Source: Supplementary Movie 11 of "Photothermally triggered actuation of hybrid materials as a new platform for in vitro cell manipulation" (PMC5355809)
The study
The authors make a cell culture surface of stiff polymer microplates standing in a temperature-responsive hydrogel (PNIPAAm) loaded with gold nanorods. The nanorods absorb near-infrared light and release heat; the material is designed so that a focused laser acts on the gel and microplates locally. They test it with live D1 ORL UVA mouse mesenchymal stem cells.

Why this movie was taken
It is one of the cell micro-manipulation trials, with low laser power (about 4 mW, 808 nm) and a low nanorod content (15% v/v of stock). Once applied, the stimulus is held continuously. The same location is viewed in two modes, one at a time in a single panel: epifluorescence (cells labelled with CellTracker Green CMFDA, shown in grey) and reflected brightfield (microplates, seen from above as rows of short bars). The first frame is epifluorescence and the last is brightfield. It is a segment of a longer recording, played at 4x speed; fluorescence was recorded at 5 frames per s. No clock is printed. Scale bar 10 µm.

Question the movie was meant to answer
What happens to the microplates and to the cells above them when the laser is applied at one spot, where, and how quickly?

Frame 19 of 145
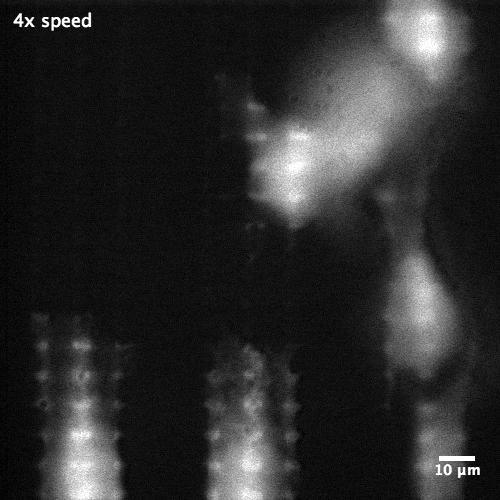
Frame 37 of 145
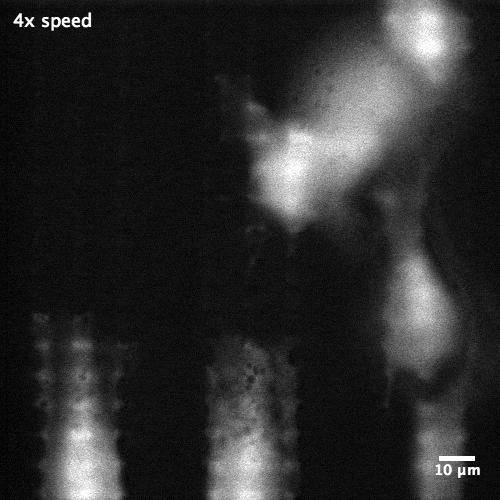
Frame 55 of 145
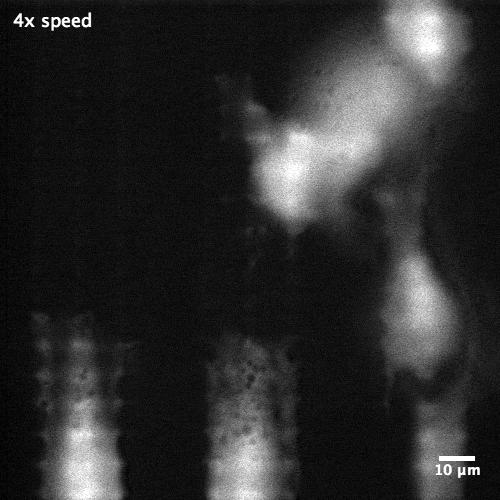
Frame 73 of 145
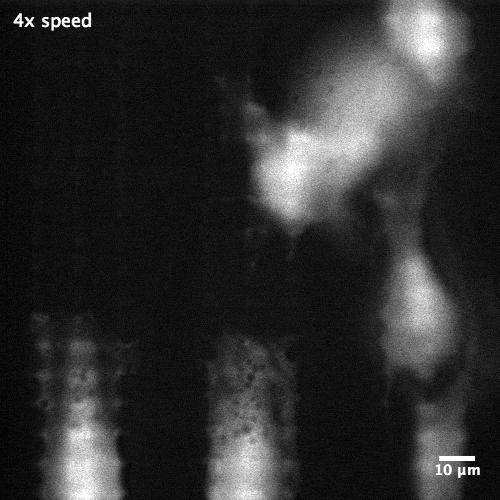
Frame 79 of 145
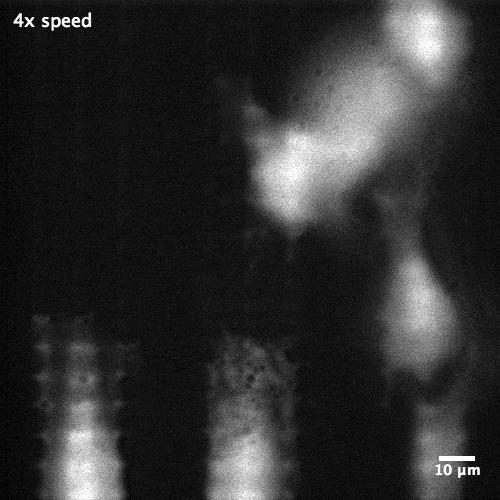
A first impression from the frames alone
Two-step response: a near-instant change in appearance, then seconds of lateral pull. Seen: between frames 17 and 19 the regular bright bars at the free end become a granular, spotted sheet, while the points have moved only about 0.5 µm. Lateral travel then continues to almost 4 µm with a time constant near 4 s, and distant points lag. Known: PNIPAAm changes state quickly once hot, but gel shrinkage is limited by water drainage. Inference: an early vertical or surface collapse may precede slower in-plane contraction, so the cell would receive a fast vertical jolt and then a slow stretch.

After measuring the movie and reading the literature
Cell image changes before plates finish moving
When the laser starts, much of the heated end of one cell changes its look within about a second, before the plates under it have made most of their sideways move, but the movie does not show whether that early change is a downward jolt or only an optical effect of the gel.

Depth was never recorded, so whether the cell is jolted downward cannot be tested here, and only one laser onset is in the movie.

What is seen is simpler. From frame 18 the heated end of the middle cell loses its bright bars and shows dark granules. At 4 of 4 near sites where both could be fitted, contrast changes faster than the plates travel: by frame 22, 49-73% of the contrast change but 14-26% of the lateral shift is done. Yet only 4 of 7 near sites change with a time constant under 4 frames (0.8 s); the most central takes 13. In the upper cell the order is mixed, with contrast faster in three of seven usable sites. So the two-step response holds for the target cell's heated end, not for the field.

The likeliest cause is a quick optical change of the gel followed by slower bending. Without cells, the patch brightens at once in 20 of 20 onsets, and the paper notes a changed refractive index. Plate lag there was readable in only 4 of 20 onsets, with poor template match. In Movie 13 stripes fade 60-68% in the first frame in 4 of 4 sustained pulses, but in a neighbour of the cell whose tip was followed, and that tip could be followed fully in one pulse. Bars are back after the experiment in this same field. That the fluorescence step and the brightening are one event is inference.

The authors credit tips moving down as they bend. For a 12 µm plate that lowering grows with the square of the sideways shift and should come late (inference). Gel-surface collapse could still lower the cell early.

Neighbours also step. The image change repeats between independent frames in 3 of 4 neighbouring cell regions, not the farthest, and in the left cell it holds in columns that do not move sideways (r = 0.89, sham -0.05). Gel whitening in the visible patch does not explain this. The slow phase partly opposes the fast one in that cell only, and mainly in one column; elsewhere it is weak or has the same sign. The supplement calls neighbours unaffected; whether this step is mechanical or optical is open.

Two-rate photothermal pNIPAAm responses are already in print for thin films. What remains new is the order of image change and plate travel beneath one cell, and the step in neighbours. The practical lesson is that early image changes should not be read as strain. Side-view imaging of plates, gel surface and cell with a laser marker would decide.

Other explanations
1) Fast true vertical drop, then slow stretch (first reader): about 25%. For: granules appear and stay; neighbours outside the patch also step. Against: rigid tilt of a 12 µm plate by 0.5 µm lowers its tip about 0.01 µm, by 4 µm about 0.7 µm, so tip lowering should lag (geometry, inference); gel-surface collapse would be needed. Test against the later refocus came out weak (|r| at most 0.31), so it neither supports nor excludes this.
2) One motion with a saturating readout: about 12%. For: contrast need not be linear in depth; central and upper sites are mixed. Against: the left-cell column at x about 80 has a fast step with no lateral travel and is partly reversed later (r = -0.58).
3) Operator focus or stage step: under 3%. Near sites lose up to 72% while sites near 100 µm stay near baseline.
4) Bleaching, gain or display: under 2%. Step survives gain and shift removal.
5) Active cell response: under 3%. Optical change occurs without cells, though that is not proof about the fluorescence step.

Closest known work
Nearest: PMC9059119 (passages read). Same: photothermally heated pNIPAAm film read by refractive index; two exponentials for long pulses, and it cites a 600 nm film with a part below 100 ms and a part over seconds. Differs: no plates, cells or lateral displacement. Left as new: the order of image change and lateral travel under one cell, and the step in neighbours.
PMC5355809 (source; opened): same movie; slow displacement, refractive index and tip lowering, not timed against each other.
PMC7357574 (passages read): whitening of gold-heated PNIPAm, tau 87 ms in channelled and 1.58 s in standard gel at millimetre thickness; no bending.
PMC3269740 (abstract only): stretching of MDCK sheets on PNIPAAm; timing not checked.

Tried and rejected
Changed on checking: 'four of five near sites' left out two sites (now 4 of 7); 'left cell has no lateral travel' was wrong for its column at x about 117, which moves about 1.2 µm, so the test was repeated without it; 'every cycle' of plate lag in Movie 8a is cut to 4 readable of 20.
Rejected: whole-region texture mixes sites; lateral fits at bounds (tau 1 or 200) or at sites whose pattern changed; (377,289) clipped by the 12 px search; fast-slow correlation with shared frames, noise-biased; the later refocus as a depth test, undecided; distance amplitudes, which include lateral motion and brightness of each cell.

